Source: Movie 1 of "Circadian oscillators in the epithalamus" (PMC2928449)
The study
The authors culture brain slices from adult male PER2::LUC knock-in mice, in which the clock protein PER2 is fused to luciferase, and use light imaging, photon counting and electrical recording to examine the habenula in isolation from the rest of the brain.

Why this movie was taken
To see where in the tissue the PER2::LUC signal comes from and follow it over days. It shows one coronal slice culture (300 µm thick) of the mid habenula from both sides of the brain, kept in darkness at 37 °C and imaged with a 20x objective and a cooled EM-CCD camera. Such slices include the medial and lateral habenula and the dorsal third ventricle, which is lined by ependymal cells. Green is bioluminescence; brighter means more PER2::LUC. Small isolated specks can be camera noise or cosmic events. Single panel; a clock in hours is printed at lower left (0 h to 176 h, roughly 1 h per frame). No scale bar is visible in the two frames seen. The caption does not state treatment; whether forskolin was added during this recording is unsure.

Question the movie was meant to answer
Where in the slice is PER2::LUC signal seen, and how, if at all, does it change over time in each region?

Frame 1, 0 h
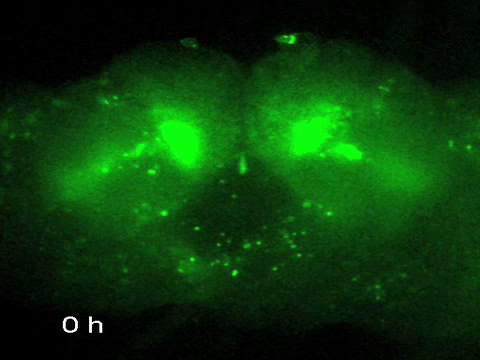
The slice isolates the habenula, a paired epithalamic relay carrying forebrain signals to midbrain monoamine centres, from the suprachiasmatic nucleus (SCN), the brain's master clock. In clock-competent cells, CLOCK and BMAL1 drive *Per* and *Cry* transcription. PER and CRY proteins accumulate, repress that drive and are then degraded, closing a loop of about 24 h. Because luciferase is fused to PER2, light reports PER2 protein abundance rather than firing. The recording asks which habenular cells sustain this loop without the SCN, and whether their rhythms stay synchronized or damp over days.

At 0 h, PER2::LUC is already abundant but strongly regional. Two compact, roughly mirror-image cell groups glow intensely on either side of the midline, probably in the medial part of the lateral habenula. The tissue nearer the midline, probably medial habenula, is much dimmer, as is the wedge of tissue below it. Weaker bands extend laterally from the bright groups. A short midline streak probably marks ependymal cells lining the dorsal third ventricle. Scattered points could be individual cells or camera noise.

The matching pattern on both sides suggests regional clock-gene expression rather than uneven damage. The brightest cores look saturated, so peak PER2 there may be underestimated, and one frame cannot reveal phase or rhythmicity.

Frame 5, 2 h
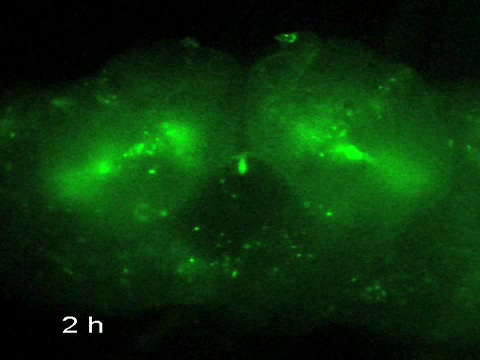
PER2::LUC falls across most of the slice between 0 and 2 h, and only a few places hold or gain. Both medial lateral-habenula groups lose about a third of their signal: the saturated cores give way to diffuse patches, so the true loss is larger. The dim tissue nearer the midline drops by about as much and the ventral tissue by about a fifth. Scattered ventral points dim in place, so most are probably cells rather than camera noise. PER2 breakdown there is probably outpacing new synthesis.

The lateral bands hold their signal or brighten slightly, while the midline streak clearly brightens, with a faint arch now visible at its top. That shape fits ependyma lining the third ventricle, where PER2 is probably accumulating.

Opposite changes in one slice argue against luciferin loss or a focus shift as the whole cause, and could mean that compartments differ in circadian phase. However, so broad and fast a drop does not look like a roughly 24 h rhythm, so a transient from slicing or medium change probably contributes. One step cannot establish oscillation.

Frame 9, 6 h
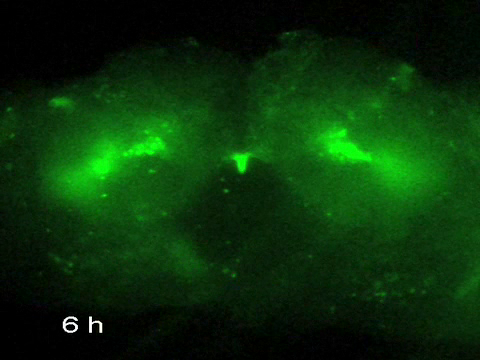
The compartments keep diverging, which strengthens the case for different circadian phases over a slice-wide transient alone. The diffuse glow at the inner end of each lateral-habenula group and the dim tissue nearer the midline fade further until about 4 h and then level off by 6 h, so PER2 clearance there is probably no longer clearly ahead of synthesis.

Just lateral to that fading glow, a compact cluster on each side brightens and fills out into a beaded patch, most clearly between 4 and 6 h. The beads could be individual cells or small clumps accumulating PER2. The 2 h note treated each medial group as one falling population; it now looks like at least two neighbours with opposite trends. The bands farther out also stay bright or rise slightly.

At the midline, the presumed ependyma grows from a streak into a T, then a broader wedge with side arms, as expected if more of the ventricular lining is accumulating PER2.

Tissue flattening or a focus shift could sharpen the clusters, and rhythmicity still needs a full cycle.

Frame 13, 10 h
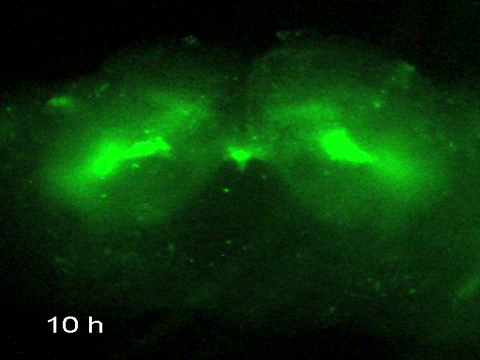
PER2 is now building up in cells dorsomedial to the lateral-habenula clusters while the clusters themselves keep gaining, so accumulation is staggered across the habenula. Between 6 and 8 h the beaded clusters fill in, and by 10 h they are saturated patches whose cells can no longer be resolved. A faint arc on each side, toward the midline, appears by 8 h and is clear by 10 h. *Per2* synthesis there probably now exceeds breakdown. The delay could be a phase difference between neighbouring cells or a wave passed on by coupling; this interval cannot separate them.

The presumed ependyma also redistributes its PER2: its downward stem dims by 10 h while the top broadens with a soft halo, suggesting subregions out of step, though slight tissue movement could contribute. Ventral tissue fades further, arguing against a uniform luciferin effect.

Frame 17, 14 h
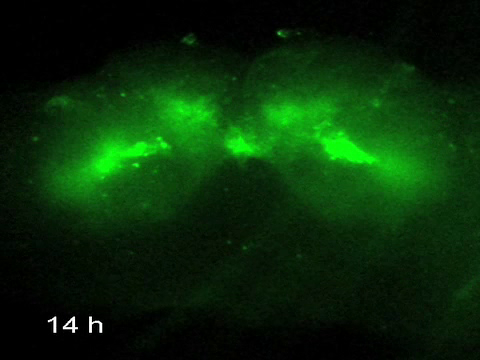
The lateral-habenula clusters appear to be passing their PER2 peak while their dorsomedial neighbours are only now reaching theirs, which fits a phase lag of about 2-4 h. The dorsomedial arcs condense into broad, grainy patches on both sides, already bright by 12 h and slightly stronger at 14 h, so PER2 synthesis there probably still matches or outpaces breakdown. This tissue lost about half its signal between 0 and 4 h and is now close to its 0 h level. A return within 14 h is too short for one circadian cycle, so its brightness at 0 h was probably a transient set by slicing or the medium.

The clusters barely change until 12 h. By 14 h the inner end of one has thinned into separate beads, and the other has lost some of its dorsal part. This suggests PER2 clearance is starting to win, although saturated cores could hide an earlier turn. The lag alone cannot distinguish a coupled wave from independent clocks.

At the midline, the presumed ependyma loses its ventral stem while PER2 spreads dorsally into a mound. This probably reflects staggered accumulation along the ventricular lining; tissue shift could contribute. Simultaneous gains and losses still argue against luciferin supply as the main driver.

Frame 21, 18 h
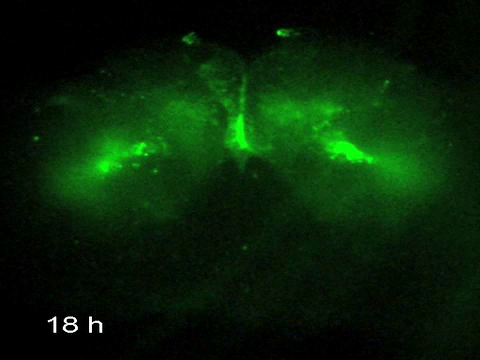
Both habenular populations are now losing PER2, while the presumed ependyma keeps accumulating it farther dorsally. The dorsomedial patches fade on both sides by 16 h and are diffuse by 18 h, so they peaked near 14 h. The lateral-habenula clusters also continue the fall they began by 14 h, one breaking into separate beads while the other shrinks but keeps a bright core. In both, PER2 clearance probably now exceeds synthesis as *Per2* transcription is repressed.

At the midline, the mound grows by 16 h, then resolves by 18 h into a bright base and a thin line running dorsally between the two habenulae. That shape supports ependyma lining a narrow ventricular cleft. A faint beaded strand on one side could be more lining or neighbouring cells. Slice flattening or refocusing may sharpen these features, but the midline's dorsal rise during habenular loss still supports a separate phase.

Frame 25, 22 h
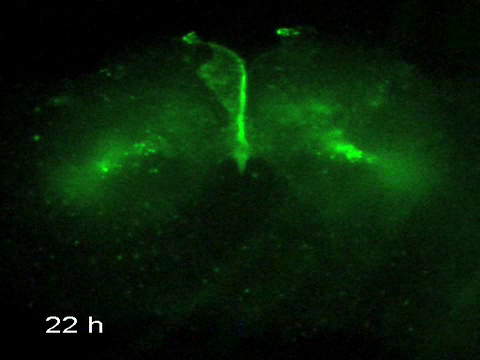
The ventricular lining is now accumulating PER2 along nearly its whole length while the habenular nuclei continue into their trough. By 20 h the presumed ependyma brightens dorsally from a faint line into a strong, continuous strip that curves over the top of one medial habenula to a bright point on the dorsal surface. Maximum signal has reached the ventral stem near 4-6 h, the base near 12 h, the mound above it near 16 h and this strip near 22 h, so PER2 appears to peak progressively from ventral to dorsal. A similar wave-like spread of PER2::LUC has been reported in third-ventricle ependyma of hypothalamic slices (PMC2745382); it could be coupling or graded independent phases. The dorsal point has a rough counterpart on the other side; both could be where the ventricle's roof or choroid plexus attaches. The beaded strand seen at 18 h now looks like the edge of a wedge-shaped sheet, probably lining viewed obliquely or superficial medial habenula. Its one-sidedness may reflect slice tilt.

The ventral stem, lowest near 16 h, has begun to recover, but to only about half its 6 h level, so a full cycle there is not yet shown.

Both lateral-habenula clusters shrink to beads or small cores and the dorsomedial patches fade, more completely on one side, consistent with continuing PER2 clearance.

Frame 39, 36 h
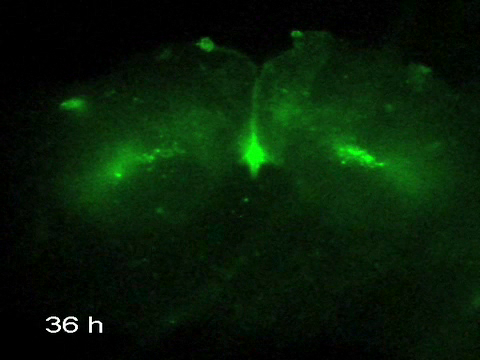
The ventricular lining is changing over from a dorsal to a ventral PER2 maximum, with timing that now looks circadian. The dorsal strip is strongest near 22-24 h, then fades steadily to a low near 32 h, so clearance there probably exceeded synthesis. Meanwhile its ventral base swells from 26 h into a saturated diamond with short side arms by 30 h, and is still intense at 36 h. A similar armed wedge formed there near 6-12 h, so its return about a day later strengthens the case for a cycle, with dorsal and ventral lining out of phase.

The wedge-shaped sheet fades along with the strip, favouring lining. On the other side a faint sheet and a second dorsal arm emerge by 28-30 h, turning the strip's top into a Y by 32-36 h, as expected for lining on both ventricular walls, so timing as well as tilt may explain the one-sidedness noted at 22 h.

The lateral-habenula clusters bottom out around 26-28 h and recover modestly by 32-36 h, well below their saturation near 10-12 h, which suggests damping, desynchrony or an incomplete rise. The blurred dip at 34 h coincides with a lasting sideways shift of the slice, so it is movement rather than PER2 loss.

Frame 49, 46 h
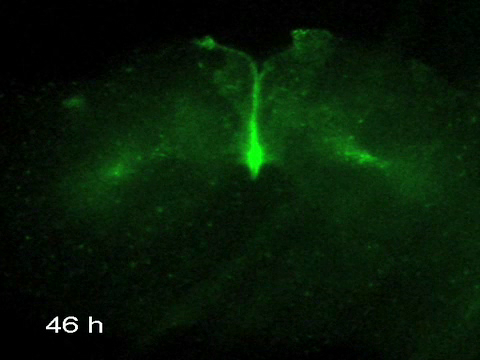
The habenular nuclei are entering a second falling phase while the dorsal ventricular lining begins another rise, repeating the order seen a day earlier. Both lateral-habenula clusters are near their maximum at 36 h, slip slightly by 38 h, then lose PER2::LUC steadily until few beads stand out at 46 h. The diffuse dorsomedial glow, highest near 38-40 h, also fades, so PER2 clearance probably exceeds synthesis again. The clusters' earlier plateau was near 10-12 h, so these maxima are roughly a day apart, as a local clock would produce. The 36 h note's "incomplete rise" now looks unlikely: this peak really was lower, through damping, desynchrony among cells, or both.

The presumed ependyma brightens dorsally from about 36 h into a strong strip by 46 h, much as it did at 18-22 h, and faint sheets flank it on both sides. Its base is brightest near 38-40 h and then narrows while staying saturated, so PER2 again peaks ventrally several hours before it peaks dorsally, an ordered delay rather than strict opposition. The midline's rise during habenular loss again argues against failing luciferin.

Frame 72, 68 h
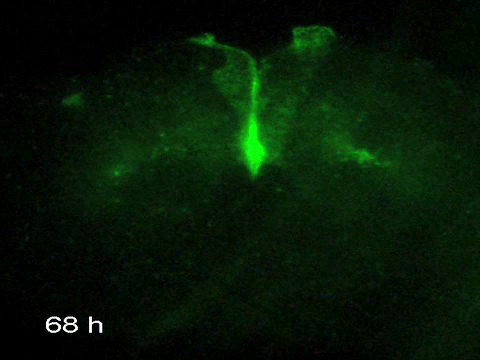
The lateral-habenula clusters complete a third, weaker PER2 cycle, so the habenula's local clocks keep running without the SCN. After a low near 48-50 h, both clusters regain PER2::LUC through 54 h, peak around 56-58 h as rows of separate beads, then dim by 68 h as clearance probably overtakes synthesis. Maxima near 10-12, 36 and 56-58 h are roughly a day apart. Because both sides still rise and fall together, their cells remain at least partly synchronized, although the peak again stays below the first day's saturation.

The presumed ependyma also repeats its sequence: the dorsal strip weakens from about 48 h to a low near 58 h while its base swells into the armed diamond, brightest about 58-64 h. By 68 h the base tapers upward as its upper part crests near 64-66 h, and the strip already exceeds its 46 h level, so for a third day the PER2 maximum appears to move from ventral to dorsal. One flanking sheet rises steeply in step with the strip from about 58 h; the other gains more slowly, so the two sheets, whether lining or superficial medial habenula, may not share one phase.

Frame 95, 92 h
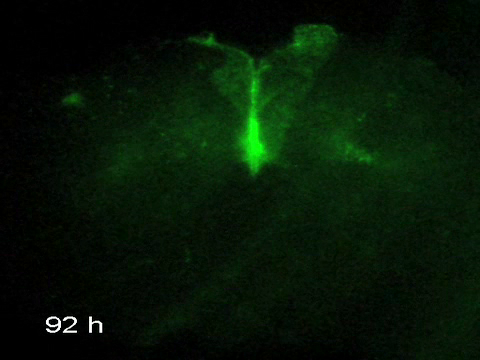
The lateral-habenula cells complete a fourth, still weaker PER2 cycle, so their local clocks persist into the fourth day without the SCN. Both clusters regain PER2::LUC after about 72 h, stand out as separate beads around 78-84 h, then fade by 92 h, about a day after the previous maximum. The two sides no longer match closely: one peaks near 80 h, is already dimming at 84 h and nearly gone by 88 h, while the other stays bright to 84 h and keeps faint beads at 92 h. The 68 h note's shared rise and fall therefore needs loosening, probably because cells in the two nuclei drift apart by a few hours without a common timing signal, although unequal damping or tissue depth could look similar.

The presumed ependyma cycles too, but with a shallower swing. Its dorsal strip is strong at 72 h, thins by 80-84 h as the base widens, and is nearly back to its 72 h brightness by 92 h, after the upper part of the base has crested near 88 h. The flanking sheet on one side dims and recovers with the strip. The other persists throughout and is slightly brighter near 82 h, so any rhythm there is weak and out of step.

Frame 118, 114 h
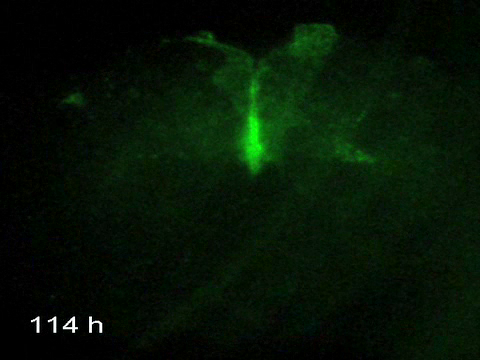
The lateral-habenula clocks run through a fifth PER2 cycle, with part of one nucleus leading the other by about 4 h. In the nucleus that faded first in the previous cycle, a few inner beads, probably single cells or small clumps, regain PER2::LUC by 96 h, peak around 98-100 h and are almost gone by 110 h. The opposite cluster changes more slowly, is brightest near 102-104 h and still holds faint beads at 114 h. The diffuse outer part of the leading nucleus crests near 102 h, together with the other side, so the lead belongs to its inner beads rather than to the whole nucleus. The same beads leading again favours a real phase difference over the unequal damping or tissue depth considered at 92 h, perhaps because these cells run slightly faster and are only weakly coupled to the rest. Fewer cells stand out, consistent with damping or desynchrony.

The presumed ependyma's dorsal strip is brightest near 94-96 h, then dims by about a fifth by 110-114 h. The base loses most of its saturation by about 100 h, and its upper part falls to a low near 102 h and crests again near 112-114 h, so a shallow ventral rhythm persists. The flanking sheets persist and soften late.

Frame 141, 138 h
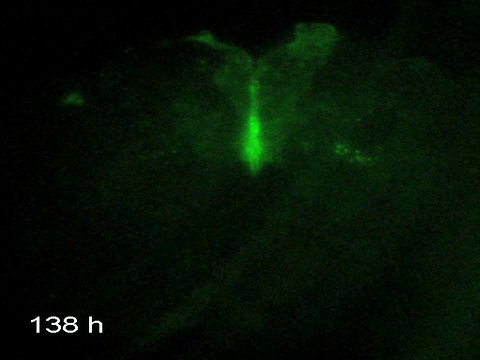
The lateral-habenula clocks run through a sixth, small PER2 cycle, with one nucleus still leading the other. In the leading nucleus, a sparse row of beads regains PER2::LUC by 118-120 h, breaks up by 126 h and is nearly gone by 134 h. The opposite cluster is most distinct around 126-130 h and keeps beads at 138 h. The leading beads return after about 21 h and the opposite cluster after about 24 h, so the gap has widened from about 4 h to 6-8 h. That fits cells running at slightly different periods and drifting apart better than a fixed phase difference, though weak signal blurs the exact lag.

Cells also seem out of step within the trailing cluster: its outer beads are already clear by 118-122 h, while a ring of beads at its inner end sharpens only by 130-134 h. This favours desynchrony among surviving oscillators as part of the decline, although damping probably contributes. In hypothalamic slices, single-cell PER2::LUC rhythms likewise lose both amplitude and synchrony over days (PMC2745382).

The presumed ependyma's dorsal strip recovers slightly around 122-126 h and fades by 138 h, a shallow swing. Its base, no longer saturated from about 124 h, dips around 120-126 h and crests near 130-134 h.

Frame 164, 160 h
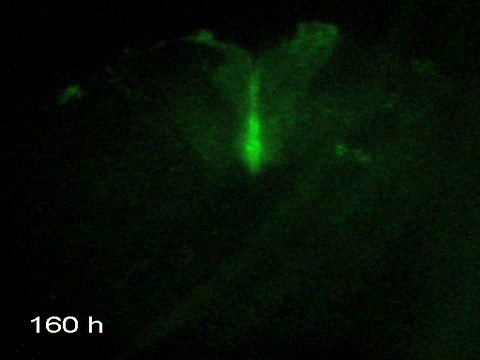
The lateral-habenula clocks seem to produce a seventh PER2 cycle, but so few cells now rise together that the group rhythm is close to the detection limit. In the leading nucleus, only a few beads regain PER2::LUC, brightest near 142-144 h. They weaken by 146 h and are lost in the background by 150 h, roughly a day after that side's previous maximum.

The trailing cluster dims and blurs through 142-146 h, recovers modestly around 150-156 h, then shrinks to two small groups by 160 h. The same side still leads, by a gap that has grown to roughly 10 h, which supports independent periods, although the trailing swing is small. One inner bead of the trailing cluster stands out near 154 h almost as strongly as near 130 h, so not all cells are damping alike; desynchrony or loss of some cells must account for part of the fading.

The presumed ependyma stays the strongest source. Its base is dimmest and most diffuse around 144-146 h, then brightens and tightens to a crest near 158-160 h, while the dorsal strip barely changes, so the remaining rhythm is shallow and clearer ventrally.

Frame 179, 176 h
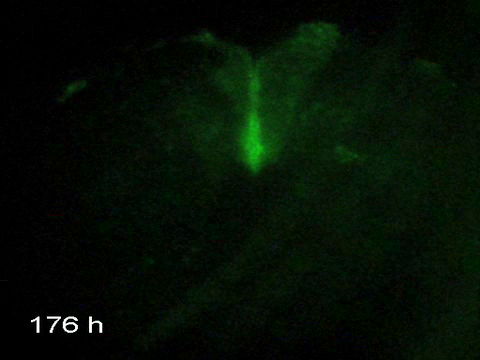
The habenula's group rhythm has nearly dissolved by the eighth day, while the presumed ependyma still shows a weak PER2 swing. In the leading lateral-habenula nucleus no cluster returns near 166 h, when its next peak was due; only a faint speck or two appears around 168-174 h, possibly surviving cells. In the trailing nucleus, outer beads fade after about 162 h as the inner ones regroup into a small, distinct cluster around 164-170 h, which then dims and blurs by 176 h. That comes well under a day after its last weak maximum, so with so few cells it probably reflects individual oscillators at different phases rather than a clean eighth cycle.

The ventricular base dims from about 162 h to a low near 172 h, looking broader and more diffuse as its core weakens, and is slightly brighter and tighter by 176 h, while the dorsal strip stays thin. The previous low was near 144-146 h, which supports a shallow, roughly daily rhythm there. Slight dimming of both lining and beads late on could also reflect declining luciferin or tissue health.

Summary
Habenular and ventricular-lining cells carry a molecular clock: CLOCK and BMAL1 drive *Per* and *Cry*, whose proteins repress that drive and are then degraded, so PER2::LUC abundance rises and falls about daily. Without the SCN, the tissue expressed this as regional rhythms. A bright medial group on each side, and much of the surrounding tissue, lost PER2 between 0 and 4 h. The dorsomedial part regained its 0 h level by 14 h, too soon for one circadian cycle, so the 0 h brightness was probably a culture transient. Lateral-habenula clusters peaked near 10-12 h and dorsomedial patches near 14 h. Cluster maxima returned near 36, 56-58 and 80-84 h, then at different times on the two sides (about 98-100 and 102-104 h; about 120 and 126-130 h; about 142-144 and 150-156 h). Later peaks generally involved less signal and fewer distinct cells, and little group rhythm remained by 160-176 h.

The presumed ependyma was offset from the nuclei and ordered from ventral to dorsal. On the first day the stem peaked near 4-6 h, the base near 12 h, the tissue above it near 16 h and the dorsal strip near 22 h. The base-to-strip sequence recurred (about 40 to 46 h, 60 to 72 h, 82 to 94 h). From about 92 h the swing was shallow, yet the lining stayed the strongest source.

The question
The movie answers this partly: clearly for location, well for early rhythms, and weakly for late ones. PER2::LUC comes mainly from the lateral habenula and the midline ventricular lining, with weaker dorsomedial signal (0, 14 and 36 h). The lateral clusters cycle about daily for roughly six cycles while losing amplitude and synchrony; frames near 12, 26-28, 36, 48, 56-58 and 80 h show it best. The lining cycles at different phases and persists (12, 22, 32, 46, 58, 72 and 94 h, and ventrally to 176 h). A medial-habenula rhythm is unresolved because its borders are unmarked and glow from the bright lining overlaps it. Saturation, movement at 34 h and possible luciferin decline prevent reliable amplitudes; forskolin treatment is unknown.

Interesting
1. The two lateral habenulae peak almost together near 56-58 h, then inner beads of one nucleus lead the other side by about 4 h near 100 h and roughly 10 h by 142-156 h. Their recurrence is nearer 21 h than the other side's 23-24 h, while the outer part of the same nucleus was still in step with the other side near 102 h. Local groups may therefore drift apart at their own periods, with weak coupling in the slice. Confidence is moderate, because signals are dim and depth may differ. Test: track single-cell phases in many bilateral slices, with and without cutting the midline.

2. PER2 in the lining peaks ventrally first and dorsally about 6-12 h later on successive days. A similar wave-like spread was reported in third-ventricle ependyma of hypothalamic slices (PMC2745382). Coupling along the lining, or graded independent phases, could produce it. Confidence is high for the first days but low late, when the swing is small; early base peaks are clipped. Test: use unsaturated imaging with ependymal and tanycyte markers, and cut the strip across to see whether the dorsal part still follows.

3. Lateral-habenula light collapses while beads persist out of step, and the lining stays bright. Neuronal oscillators may desynchronize, damp or die, whereas lining cells survive better. One bead staying almost as prominent at 154 h as at 130 h argues against uniform damping, and single cells in hypothalamic slices lose both amplitude and synchrony (PMC2745382). Confidence is high for the difference, low for the cause. Test: apply forskolin or fresh luciferin late, then stain for viability. Recovered group peaks after forskolin would show surviving oscillators, though not by themselves separate desynchrony from damping; single-cell tracking would.

